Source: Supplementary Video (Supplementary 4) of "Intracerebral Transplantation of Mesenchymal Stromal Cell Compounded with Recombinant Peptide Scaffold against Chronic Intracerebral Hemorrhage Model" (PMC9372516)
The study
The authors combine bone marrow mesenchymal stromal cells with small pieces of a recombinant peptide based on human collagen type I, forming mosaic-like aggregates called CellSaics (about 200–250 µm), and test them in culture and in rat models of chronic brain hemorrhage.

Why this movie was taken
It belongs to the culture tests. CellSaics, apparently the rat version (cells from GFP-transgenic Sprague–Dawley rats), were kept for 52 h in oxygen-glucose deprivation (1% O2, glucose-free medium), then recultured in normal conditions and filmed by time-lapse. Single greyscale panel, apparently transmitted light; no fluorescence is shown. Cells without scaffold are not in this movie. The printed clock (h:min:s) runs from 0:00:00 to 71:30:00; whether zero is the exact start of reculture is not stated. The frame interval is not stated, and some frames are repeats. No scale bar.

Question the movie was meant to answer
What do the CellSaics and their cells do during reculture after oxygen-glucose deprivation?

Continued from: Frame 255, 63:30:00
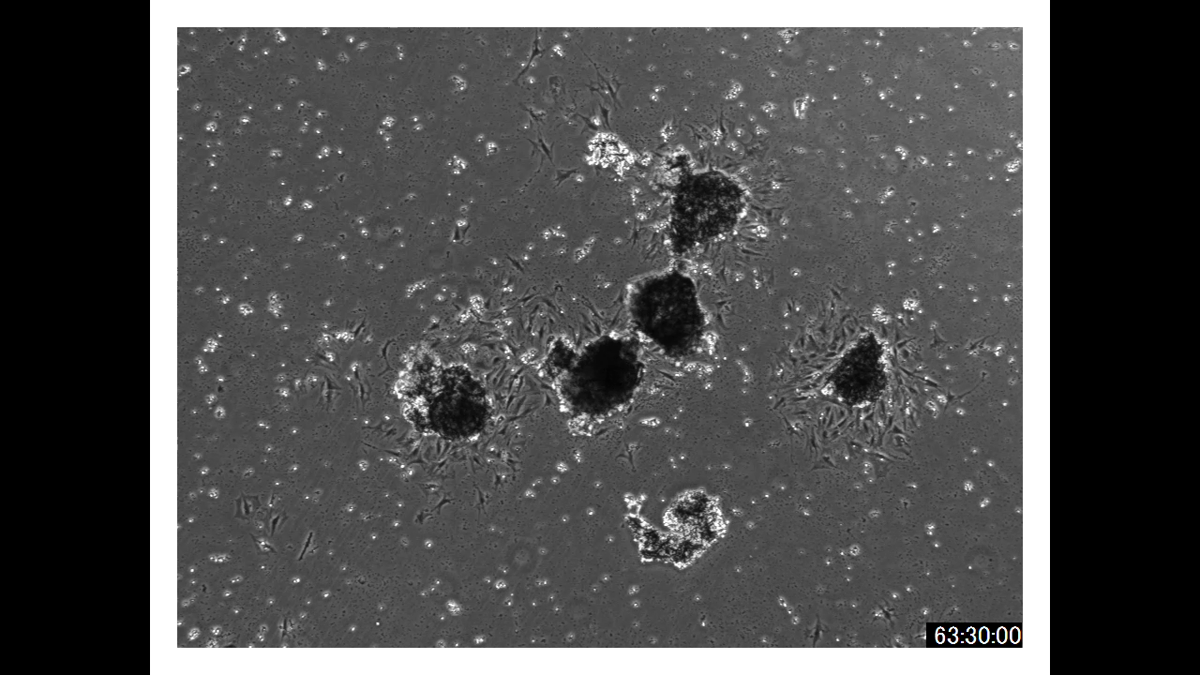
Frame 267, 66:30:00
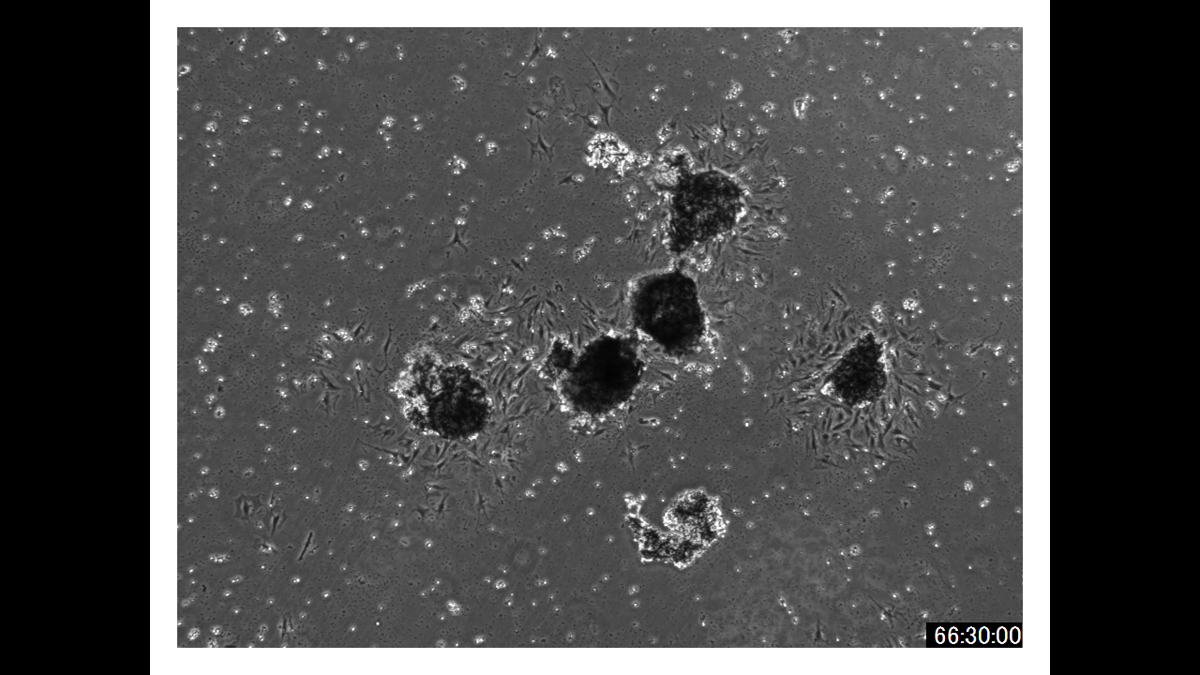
The stromal cells are still dividing and remodelling their adhesions while the aggregate chain holds its arrangement. Beside the left-hand aggregate, on the side facing the central one, a flat dark cell rounds into a bright body at 66 h and by 66:30 has drawn out into two parts. Beside the central aggregate's upper-right neighbour another cell rounds at 65.5 h and has flattened again by 66:30, probably also as two cells. Both sit in the outgrowth between and around the aggregates, so proliferation continues nearly three days into the film.

At the isolated aggregate, the granular tag on its side facing the chain is drawn out into a sharper point, and the edge running from there to its tip straightens. This suggests tension, probably from actomyosin in cells anchored to the peptide and the surrounding halo, though a local shift of loose material could look similar. The branched cell beyond the halo's outer rim keeps its long outward process, and the halo hardly widens.

Left of the left-hand aggregate, one cell stretches from a curved form into a long spindle, and cells near the refractile clump lengthen and branch. Such shape cycling with little net travel fits continued probing. The faint mottling below the isolated aggregate is probably optical, not new cells. The loose mass stays inert.

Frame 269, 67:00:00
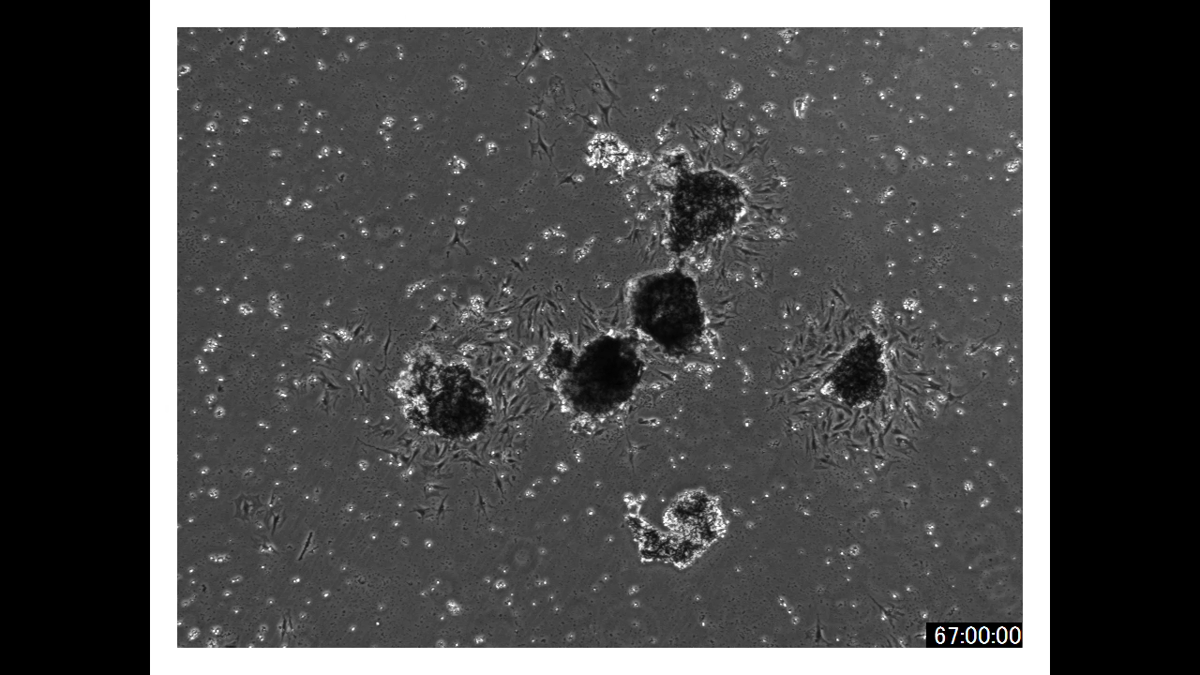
The stromal cells complete a division while the aggregates hold their arrangement. Beside the left-hand aggregate, on the side facing the central one, the bright two-part body has resolved into two flat, dark cells lying side by side where one cell had been, and beside the central aggregate's upper-right neighbour a pair of spindles lies where a cell had rounded. Such rapid re-spreading suggests that the daughters have working adhesions. The other spindle cells, including the radial halo around the isolated aggregate, change only slightly, and its pointed tag and straight edge persist, which is compatible with continuing tension but does not demonstrate it. The uppermost aggregate and the one below it stay nearly touching, and the cell network between the left-hand and central aggregates causes no measurable approach. Half an hour is short for these slowly crawling cells, so this does not show that migration or contraction has ended.

The faint mottling below the isolated aggregate has disappeared while nearby bodies stayed in place, which supports the reading that it was optical; attached cells would be unlikely to vanish so quickly without leaving rounded bodies. The loose mass remains inert.

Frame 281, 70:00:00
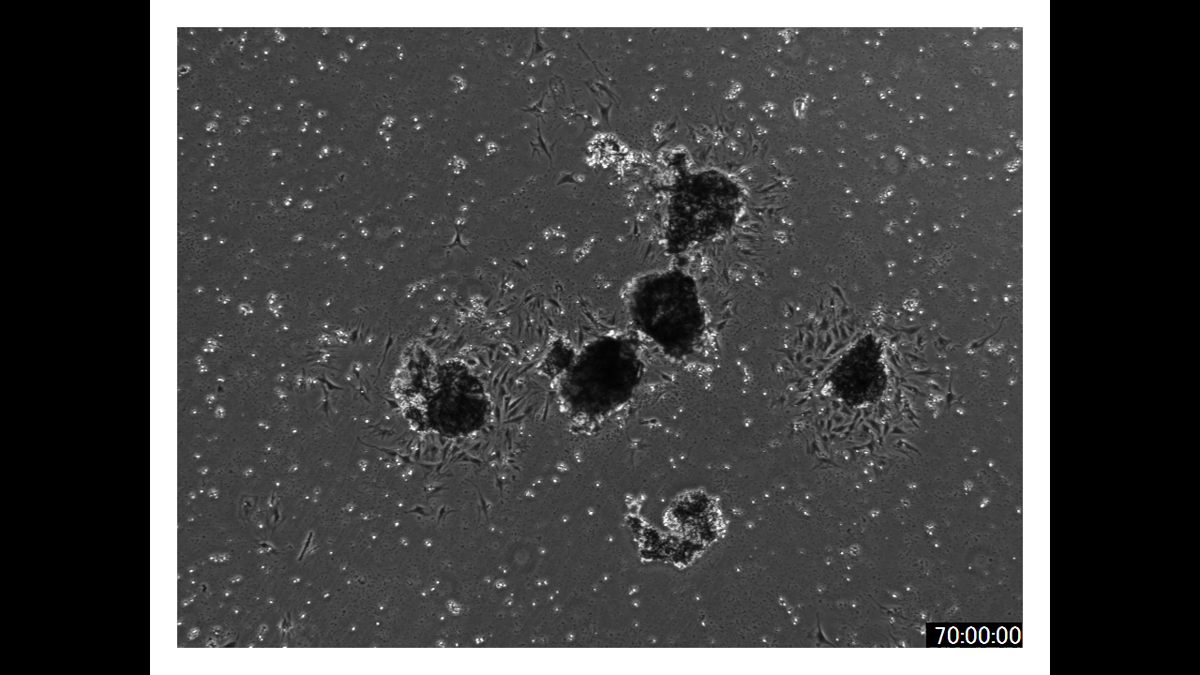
The stromal cells keep re-spreading and shifting their adhesions, while the aggregates hold their places. The two daughters beside the left-hand aggregate stretch into separate spindles among their neighbours. The branched cell beyond the isolated aggregate's halo gradually withdraws its long outward process, mostly by 69 h, and lengthens in another direction, as crawling cells do when they exchange one adhesion for another. The long spindle left of the left-hand aggregate straightens, and the branched cell below the central aggregate begins to draw in its processes. A cell against the flank of the central aggregate's upper-right neighbour rounds and brightens near 69 to 69.5 h, then flattens; two daughters cannot be made out there.

The left-hand aggregate shows a darker strip and a dark spot in its loose margin, but I would not read this as its core rounding up. The field dims and sharpens over the same hours and even the inert loose mass darkens, so part of the change is optical; some redistribution of material in the margin remains possible. The darker side lobe of the uppermost aggregate is subject to the same caution. The chain keeps its spacing, so no net traction is evident. The isolated aggregate's halo rearranges without clearly widening, and the loose mass stays put.

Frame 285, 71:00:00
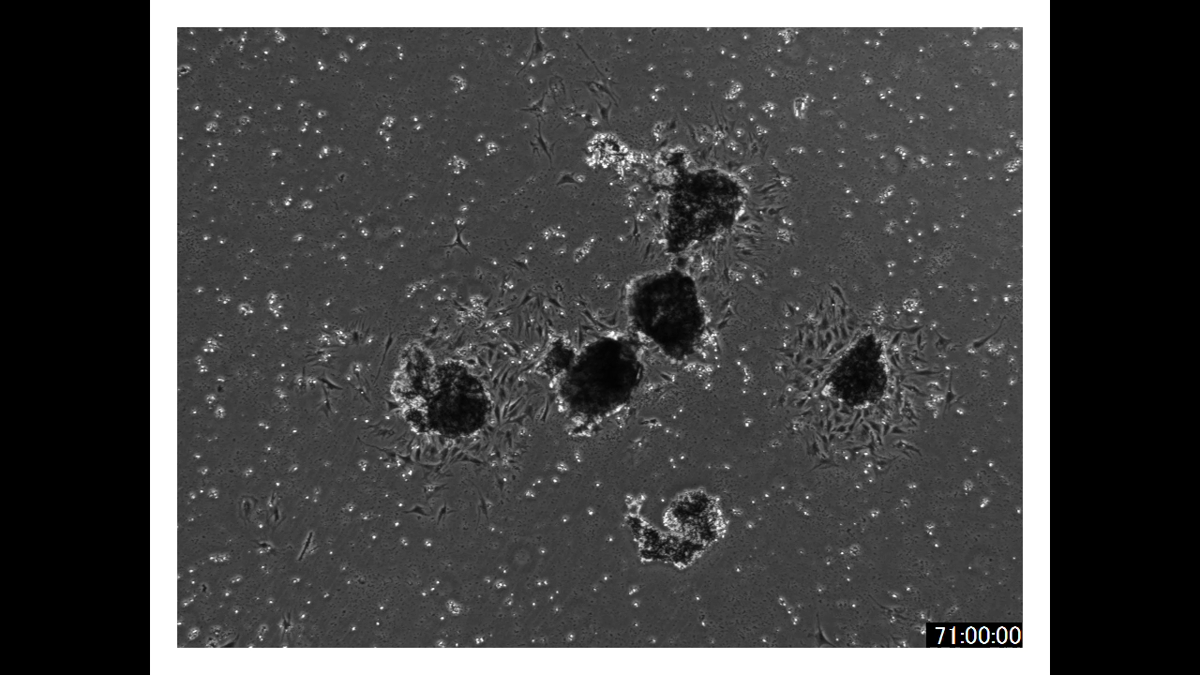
Little changes over this hour: the stromal cells keep adjusting their adhesions, while the aggregate chain holds its spacing. The clearest change is just below the central aggregate, where the branched cell that had been drawing in its processes loses most of its visible outline, mainly by 70:30, leaving a small, faintly refractile body. It may have released most of its adhesions and contracted, but a slight focus change could also hide such thin processes, and they need not be gone. Rounding can precede division, but this cell does not form a bright sphere and no daughter cells appear.

The left-hand aggregate keeps the darker strip and spot in its granular margin, without further visible advance. The near-contact below the uppermost aggregate and the cell network between the left-hand and central aggregates also persist without drawing the masses together. The isolated aggregate's halo gains no clear ground, and the loose mass stays inert. One quiet hour does not show that outgrowth or contraction has ended.

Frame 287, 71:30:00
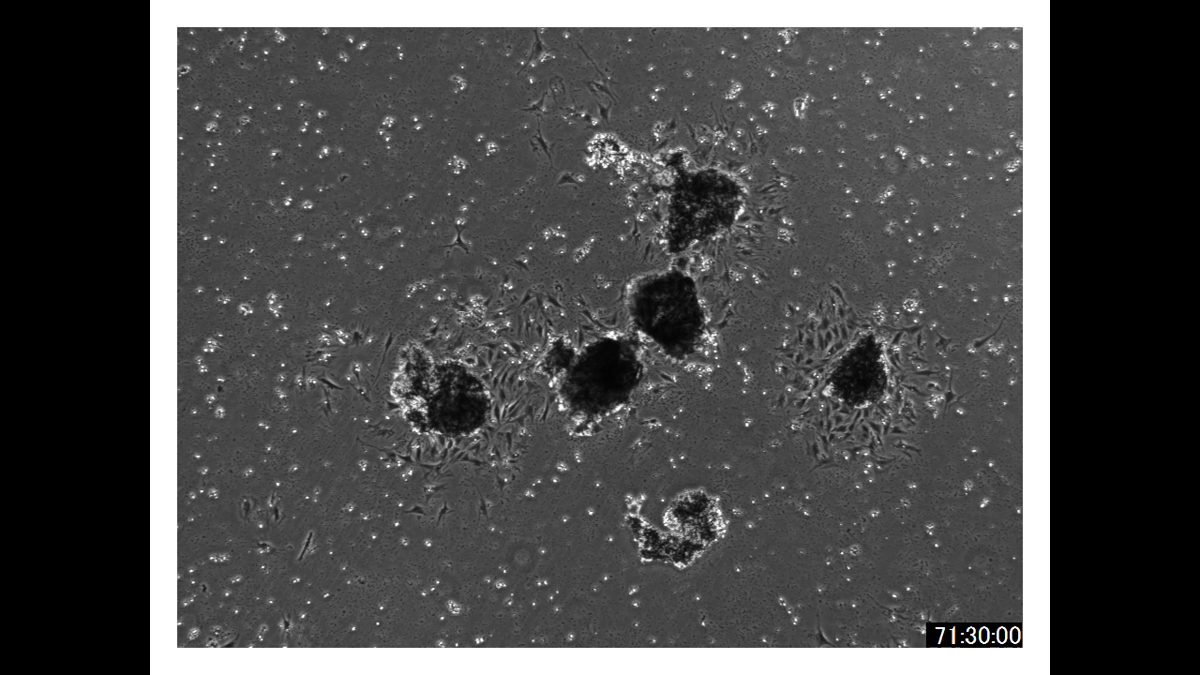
The recovered stromal cells and aggregates hold their arrangement over this last half hour, with only slight changes in cell outline. The spindle cells below the left-hand aggregate and around the isolated one stay spread, so they remain attached to the end of the recording. Below the central aggregate, faint processes of the branched cell are visible again, so it had not detached; it either re-extended them or they had only been out of focus. The dark strip in the left-hand aggregate's margin looks paler as the whole field brightens, which points to an optical change. The near-contact below the uppermost aggregate and the cell network beside the central one persist without drawing the masses together.

Across the whole film, several CellSaics kept cells able to spread, crawl, divide and probably pull on peptide and neighbours for about three days of reculture, while the loose mass stayed inert. Recovery is therefore real but uneven. The film does not show how many cells survived inside, how much of the outgrowth came from division rather than migration, or whether the scaffold protected the cells, since scaffold-free cells are absent.

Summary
CellSaics hold stromal cells on collagen-derived peptide, which the cells probably grip through integrins and pull through actomyosin. At 0 h, after deprivation, most loose bodies are rounded and only a few spindle cells are attached. By 9 h, spindle cells fringe several aggregates and a bridge between the upper two has parted. From about 9.5 h, spread cells divide: they round up, split and re-flatten as pairs, at least ten times clearly by 67 h. The central aggregate behaves as a body on changing anchorages: it turns slowly to 18 h, by about 50° more to 27 h, and back by roughly 35° between about 42 and 51 h, while its upper-right neighbour turns the other way. That neighbour approaches the uppermost aggregate in two steps, from about 31 to 45 h and again from about 58 to 60 h. Flaps and notches draw in from 27 to 36 h, consistent with compaction. Cells span from the left-hand group to the central aggregate by about 49.5 h. Halos thicken until about 62.5 h; afterward cells mainly change shape, with divisions still seen near 66 h. The loose mass stays inert throughout.

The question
The movie answers partly. During reculture, several CellSaics retain living cells that spread, crawl outward, divide and form dense halos, while the aggregates turn, compact and change contacts. Comparing 0 h with 36 h and 62:30 shows the outgrowth clearly around the isolated and left-hand aggregates; the cells below the left aggregate at 38 to 39 h, 50 to 51 h and 58 to 59 h show division most plainly. At 71:30 cells are still attached, with little further expansion. Recovery is uneven, since the loose mass releases no obvious cells. Transmitted light cannot show survival inside the dark cores. Migration and proliferation both occur, but their shares are unknown, because divisions in crowded halos are easily missed. Without scaffold-free or non-deprived cultures here, the movie cannot show that the scaffold protected cells.

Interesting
First, aggregates with early halos turn least: the isolated and left-hand ones by about 10° or less and the uppermost by about 24°, whereas the central one, with little outgrowth until late, turns about 80° before turning back. Surrounding cells may anchor an aggregate. Confidence is low to moderate, given few aggregates; counting halo cells against rotation in many, with and without blebbistatin, would test it.

Second, the dark cores of the isolated, left-hand and central aggregates each shrink by about 13 to 16% between 3 and 66 h, whereas the central one's upper-right neighbour does not shrink. Cells may be leaving, or cores may be compacting or losing peptide; the central core shrinks without an early halo, so outgrowth alone is not a full explanation. GFP tracking and labelled peptide would separate these.

Third, cells link the uppermost aggregate to the small refractile clump by 54 h, yet the clump barely moves. Residual peptide or debris may offer a foothold that guides migration. Confidence is low, because chance contact is possible; labelled peptide fragments placed near aggregates, with and without integrin-blocking antibody, would test it.

